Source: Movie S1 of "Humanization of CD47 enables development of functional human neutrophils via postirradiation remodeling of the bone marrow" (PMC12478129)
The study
The authors make MaGIC mice (C57Bl/6N background, lacking Rag1 and Il2rg, carrying human CD47, M-CSF, GM-CSF, IL-6 and thrombopoietin genes). The mice are irradiated and injected with human CD34+ blood stem and progenitor cells; the authors then examine the human immune cells that arise in them.

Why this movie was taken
It is part of a set of ex vivo tests of neutrophil behaviour. Human neutrophils were isolated from the bone marrow of engrafted MaGIC mice and placed in an EZ-TAXIScan chamber heated to 37 °C. About 10,000 cells were loaded into the lower reservoir, and 1 µL of 1 µM IL-8 (a human neutrophil chemoattractant) into the upper reservoir. A companion movie shows neutrophils from fresh human bone marrow. Single panel; no fluorescent marker is mentioned. Images were taken every 30 s for 20 min (41 frames). No clock or scale bar is printed; scale unknown.

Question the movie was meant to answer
Do these cells move when IL-8 is placed in the opposite reservoir, and if so, in what direction and how fast?

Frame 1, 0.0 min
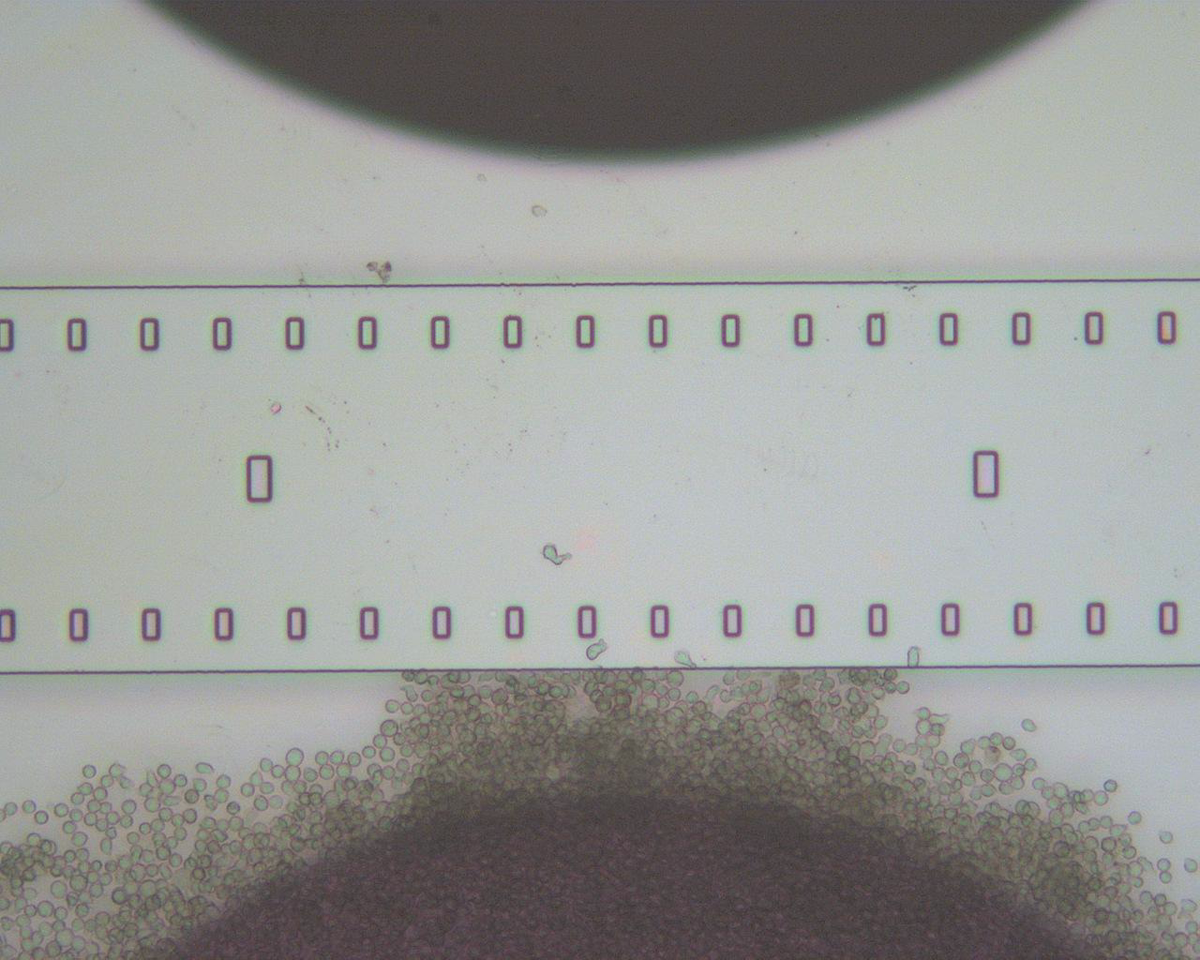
Human neutrophils from the marrow of an engrafted mouse wait on one side of a shallow, pillared terrace, with IL-8 in the reservoir opposite. As IL-8 diffuses across, it should form a gradient. In human neutrophils generally, IL-8 binds CXCR1 and CXCR2, and Gi signalling, through PI3K and Rac, drives actin assembly at the front while RhoA and myosin contract the rear. A cell that senses more IL-8 on one side polarises and crawls that way. The receptors rise with maturation, so the test asks whether neutrophils raised in a mouse marrow have this machinery in working order, and whether they crawl toward IL-8 and how fast.

At this moment nearly all the cells are round and unpolarised, piled up to the terrace edge, as expected of cells that have settled there but not yet responded. Only about four have entered. They are elongated or irregular, and the most advanced, already past the first pillar row, has a bulky body and a thin projection, probably a trailing tail. These may be early responders, or cells spontaneously active or carried in during loading; one frame cannot show direction or speed. The far side of the terrace is essentially empty of cells, so later arrivals there will be easy to recognise.

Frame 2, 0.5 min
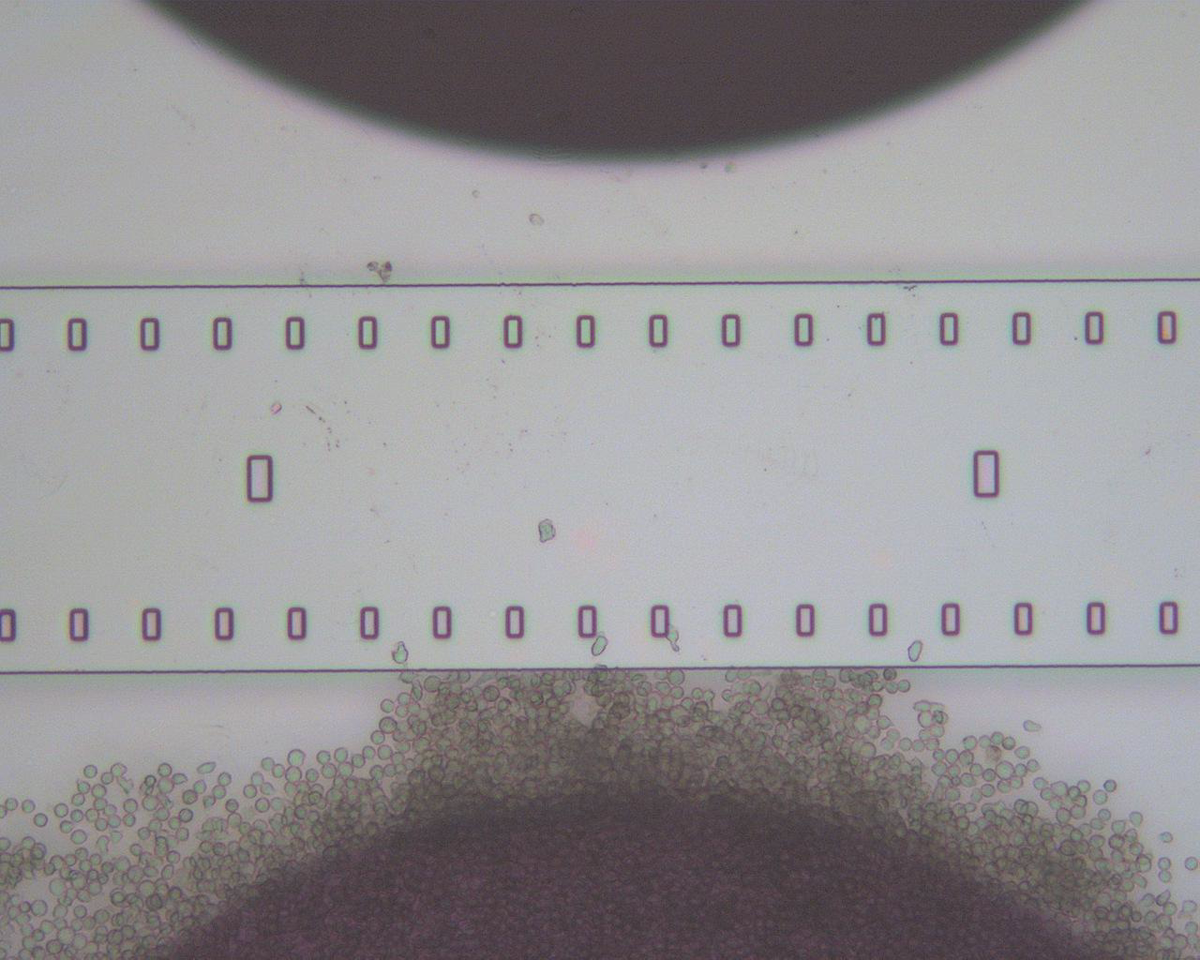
The leading neutrophils have begun crawling toward IL-8. The most advanced cell moves about one and a half cell diameters up the terrace in 30 s and becomes compact as its thin projection disappears, which supports the earlier reading of a tail that has now been pulled in. A second cell advances a similar distance, slanting toward a pillar, with its narrow end pointing back to the starting side. This is the expected layout of a front driven by actin assembly and a rear drawn in by myosin, though neither is imaged.

The response is uneven: two other cells near the edge barely advance, and a fifth has newly entered, while the pile stays mostly round. Uneven receptor levels or maturity could explain this, as could a gradient still forming. Passive flow fits poorly, since the cells change shape and move unequally, and small particles on the far side shift the opposite way. One interval cannot separate directed from random crawling.

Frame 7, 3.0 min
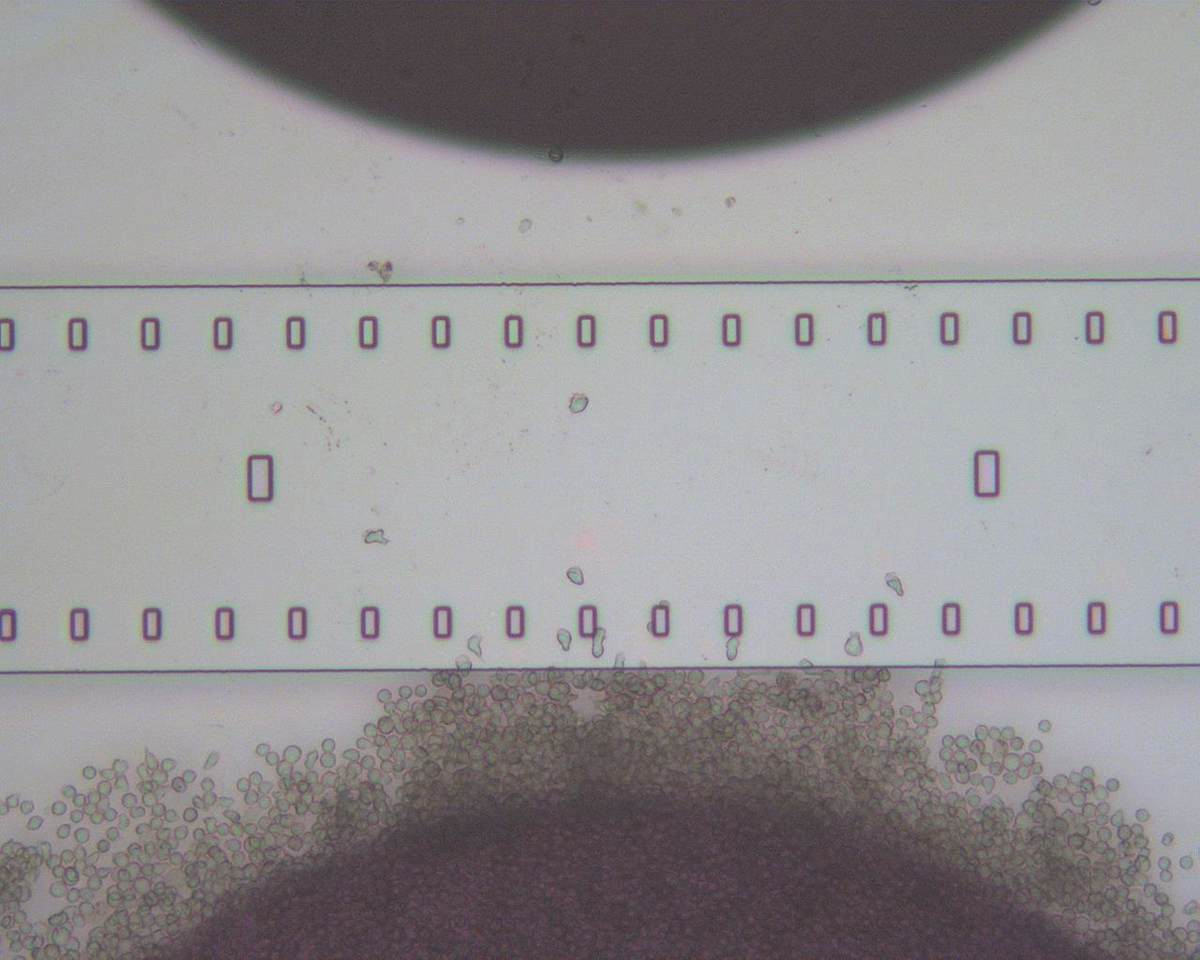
The neutrophils now show sustained migration toward IL-8, and recruitment from the pile has begun. The leader climbs in every 30 s step, at roughly three cell diameters per minute with only slight sideways drift, and is now past the middle of the terrace. The other early entrants also net up the terrace, including those that had barely advanced, so they were probably late to polarise rather than unresponsive. This shared direction argues against random crawling, though without a no-IL-8 control a general bias away from the crowd remains possible.

Their progress differs: one cell lingers beside a pillar, and another slows as it stretches sideways, perhaps reorienting its front. From about 2 min, five or so more neutrophils enter at separate points, many elongated, with others squeezing over the edge. That delay fits IL-8 only now reaching an effective level there. Most of the pile stays round. A round object at the IL-8 reservoir rim did not cross the terrace, so it is not an arrival.

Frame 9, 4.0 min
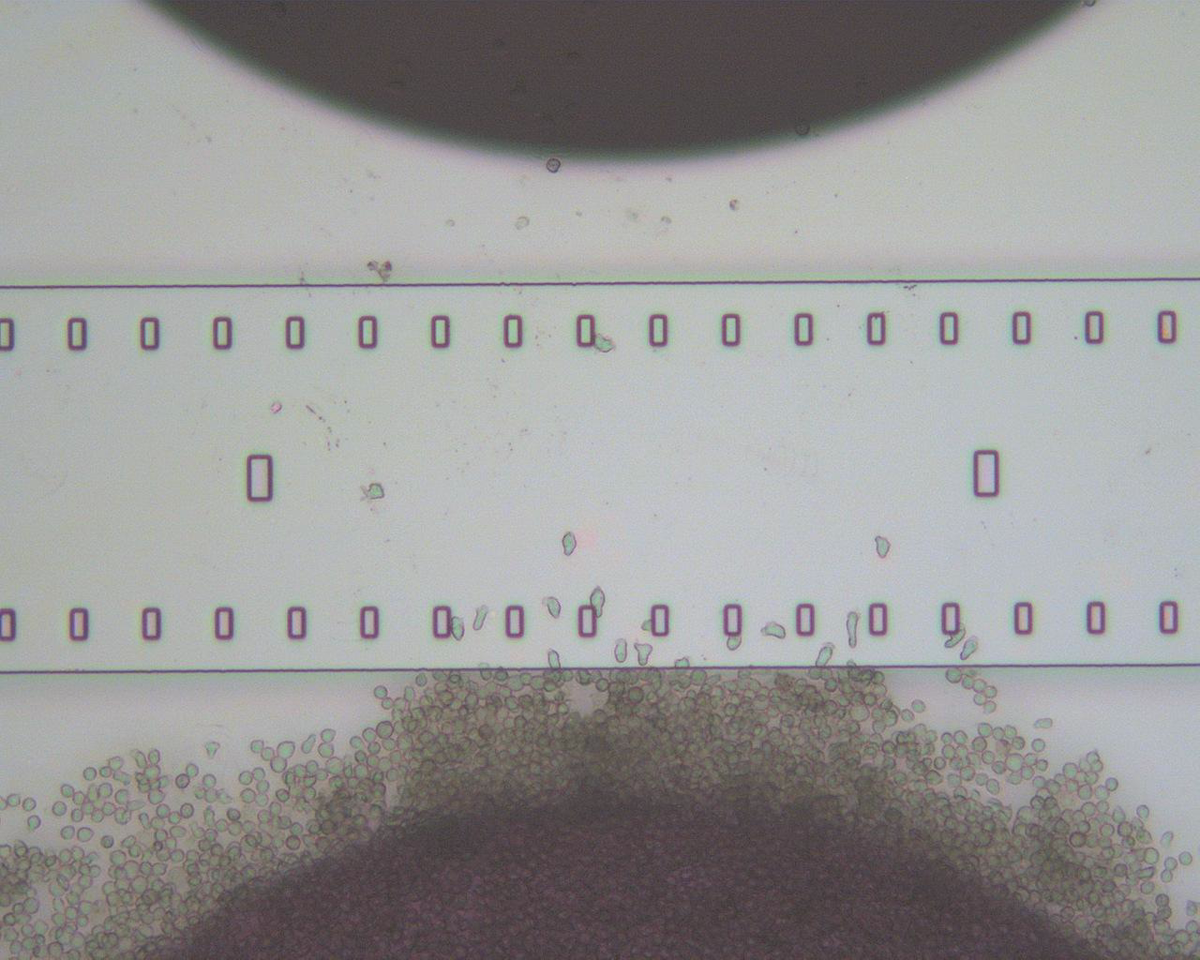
The neutrophils keep climbing toward IL-8, and a second, larger wave is now following the first entrants. The leader speeds up to nearly four cell diameters per minute. It heads straight for a pillar of the far row and shifts sideways past its corner, so it can change course at an obstacle without losing its overall heading, probably by extending a new front beside the pillar. The cell that had stretched sideways becomes compact and advances more than two diameters, supporting a brief reorientation rather than a stall. The next two cells are slower, at about two diameters per minute.

Behind them, the number of neutrophils between the edge and the first pillars rises to about a dozen, mostly elongated, with one newly past the row and a few lingering at pillars. Continued entry fits IL-8 spreading into the pile, though relay signals such as LTB4, known in other neutrophil swarms, could contribute. At one flank of the pile, round cells shift sideways, probably by passive drift, unlike the polarised cells crossing the terrace.

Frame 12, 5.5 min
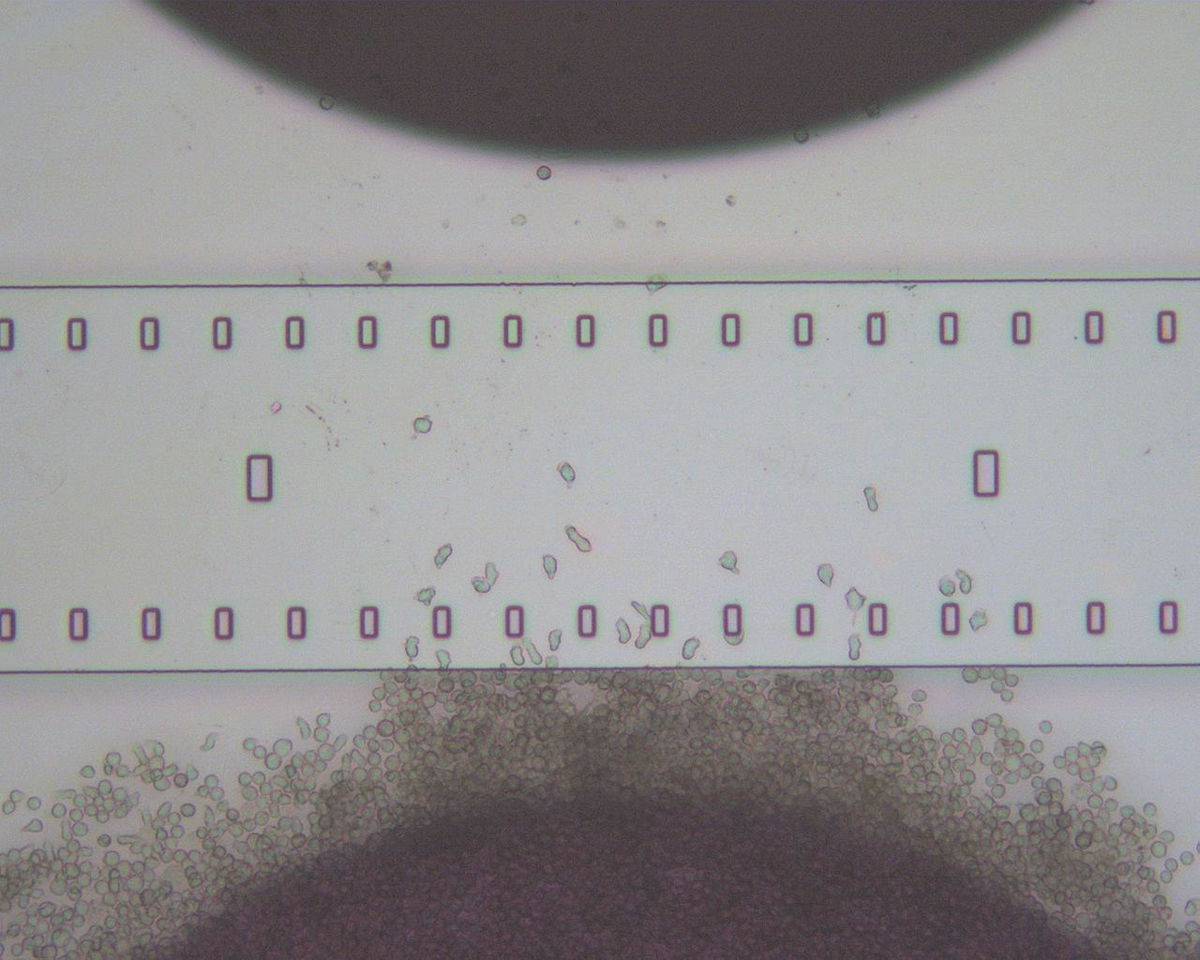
The first neutrophil has now crossed to the IL-8 side of the terrace, and the second wave has become a broad advance behind it. The leader slips between two far-row pillars on a slant and is at the far edge by 5.5 min; its path speed holds near three cell diameters per minute. Followers past the first pillar row rise from a handful to about fifteen, spread widely along it and all net up the terrace. This makes chance wandering or one unusual cell a poor explanation, although it does not by itself exclude dispersal from the crowd.

Speeds differ again: one of the two slower followers now nearly matches the leader, while one neutrophil stays at a pillar. Another advances with a broad front but trails a long thin tail that shortens by 5.5 min, as expected when rear adhesions, probably integrin-based, release late and myosin pulls the tail in. New cells keep entering, yet most of the pile stays round, so recruitment is still confined largely to its edge.

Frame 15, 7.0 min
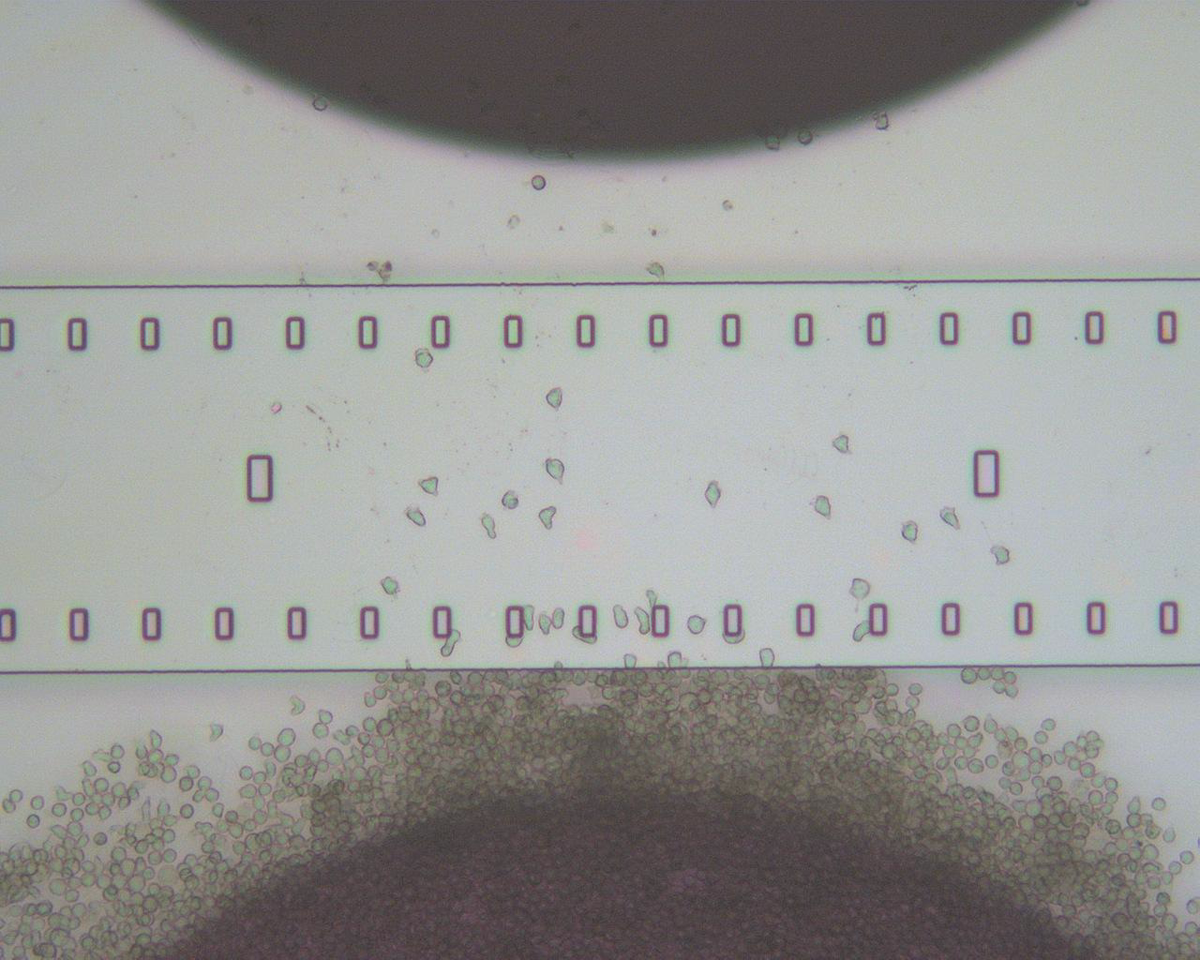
The neutrophils on the open terrace advance as a group toward IL-8, while those behind them are held up at the first pillar row. About fifteen cells move 2.5 to 3 cell diameters per minute, on slightly different slants. The second cell, despite a sideways detour, reaches the far row. Several earlier elongated cells are now compact or wedge-shaped, so they probably remodel front and rear repeatedly as they crawl.

The leader has just cleared the terrace edge and nearly stops, shifting only sideways. Probably the gradient is flatter there, or the deeper space removes the confinement that aided its crawling, or the high IL-8 has desensitised its receptors.

At the first pillar row, about ten neutrophils manage one diameter per minute or less, and some hug pillars. Only about one newly joins the advancing group, and a bare gap opens behind it. Obstruction, incomplete polarisation or a weaker gradient could explain this. Entry continues, so recruitment has not stopped, but it no longer feeds the advance at the earlier rate.

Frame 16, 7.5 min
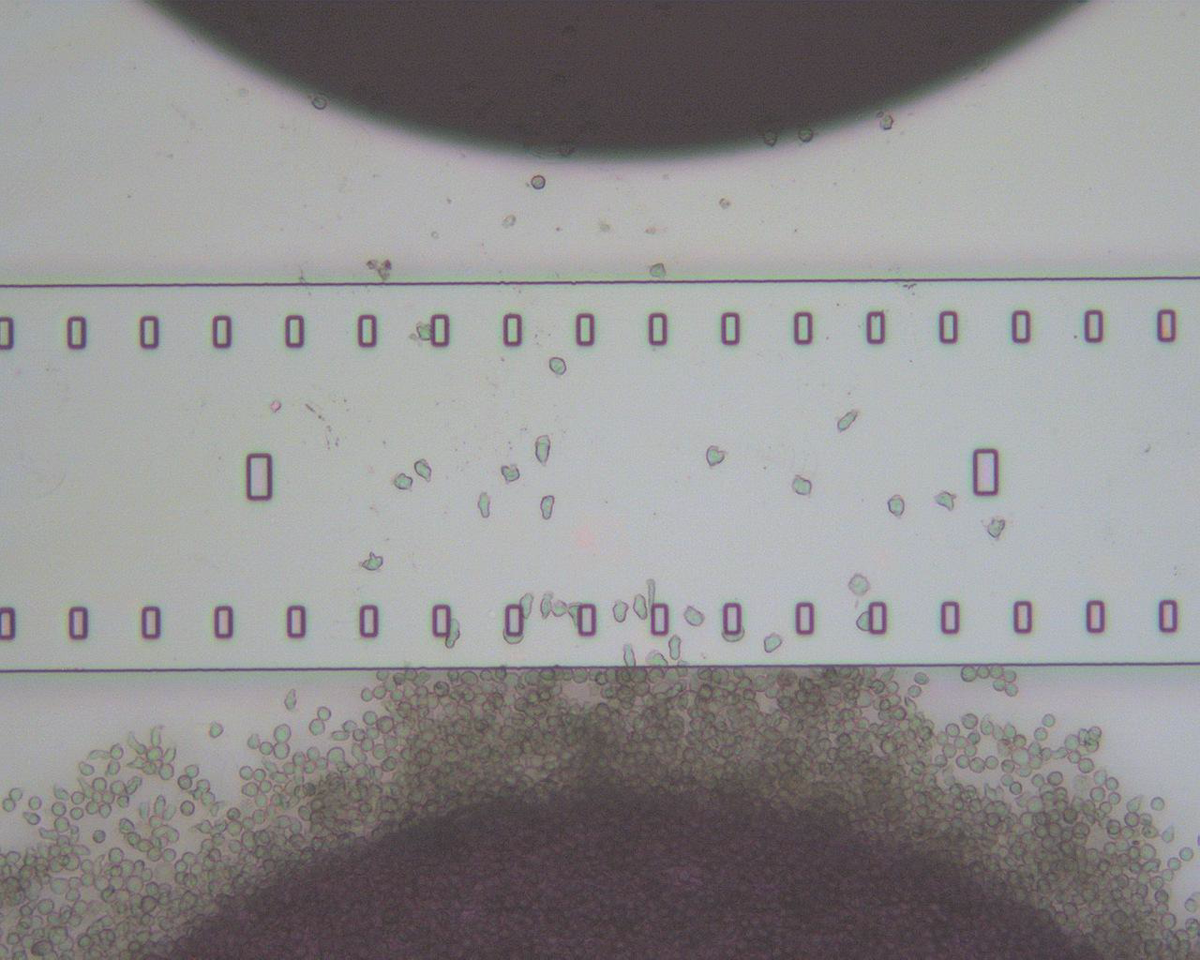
The neutrophils on the open terrace keep migrating toward IL-8, and those at the first pillar row are still slow but not inert. Most of the advancing group gains 1 to 2 cell diameters in 30 s, on varied slants, although a few gain barely half. The second cell now works its way past a far-row pillar and a third nears that row, while the leader, beyond the terrace edge, again hardly moves.

At the first row, most cells edge forward by about half a diameter. One neutrophil that was pressed beneath a pillar now squeezes up along its side, and another stretches a long, thin process ahead past a pillar. This supports obstruction as part of the delay, with cells probably probing for a route; a process pointing up the terrace is more likely a new front than a tail. Yet one cell already clear of the row also stalls, so weak polarisation or a shallow gradient probably contributes. None visibly closes the gap, although entry continues at the edge.

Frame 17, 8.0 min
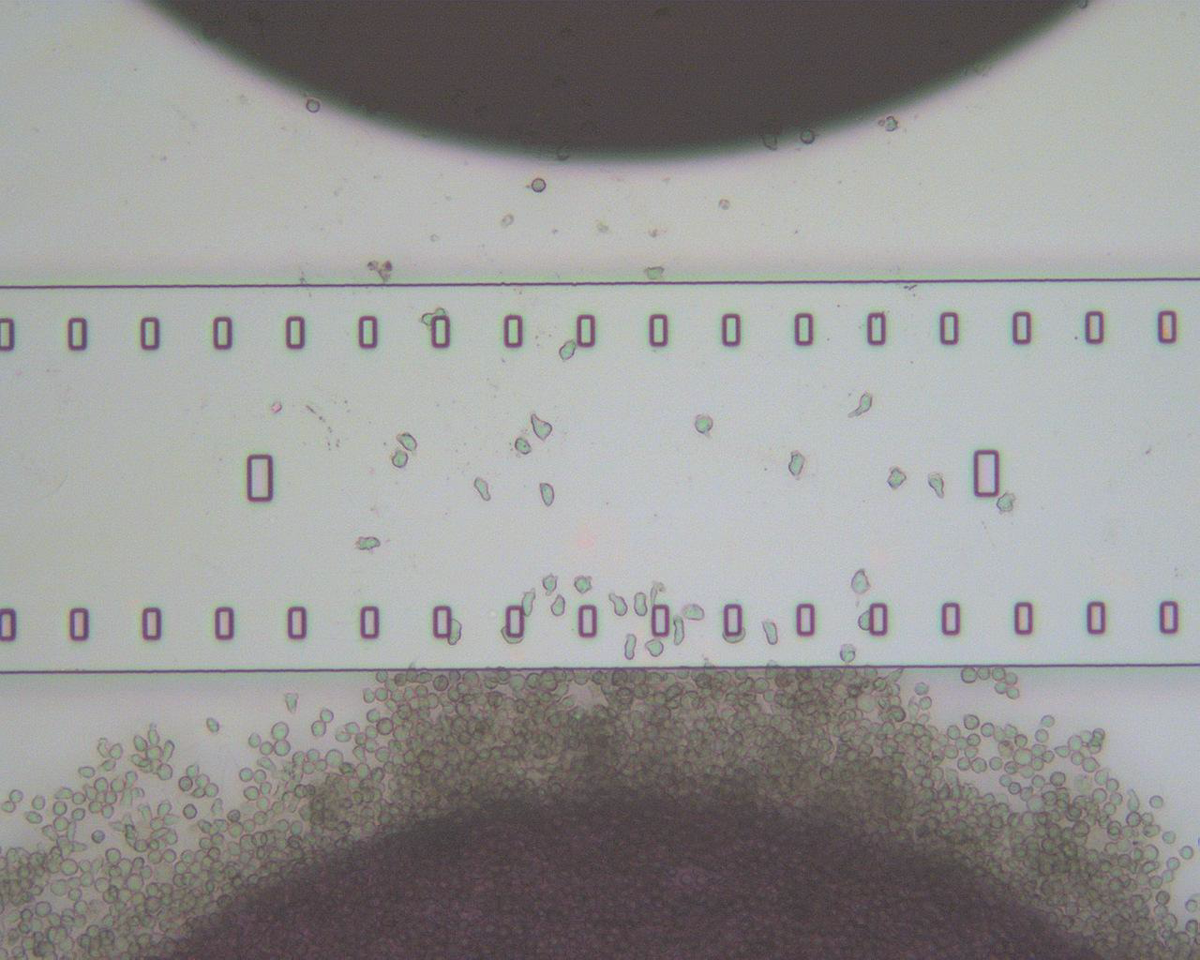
The delay at the first pillar row begins to ease, as two neutrophils from the held-up cluster break clear of it. Each gains about 1.5 cell diameters in 30 s, similar to the pace of the group ahead, and one had been pressed against a pillar. This shows that at least some stalled cells can still move well, so obstruction probably contributed to their delay. Several pillar-hugging cells stay put. The long process seen earlier is now shorter and bent at its tip, while the cell hardly advances, which fits a probing front that has not yet gained useful traction. One newly visible neutrophil enters near the edge.

On the open terrace, the group still migrates toward IL-8 at mostly 1 to 2 diameters per 30 s. The second cell flattens around the upper end of its far-row pillar, and a third now reaches that row. The leader remains nearly stationary beyond the edge, so its halt is becoming sustained, but its cause remains unclear.

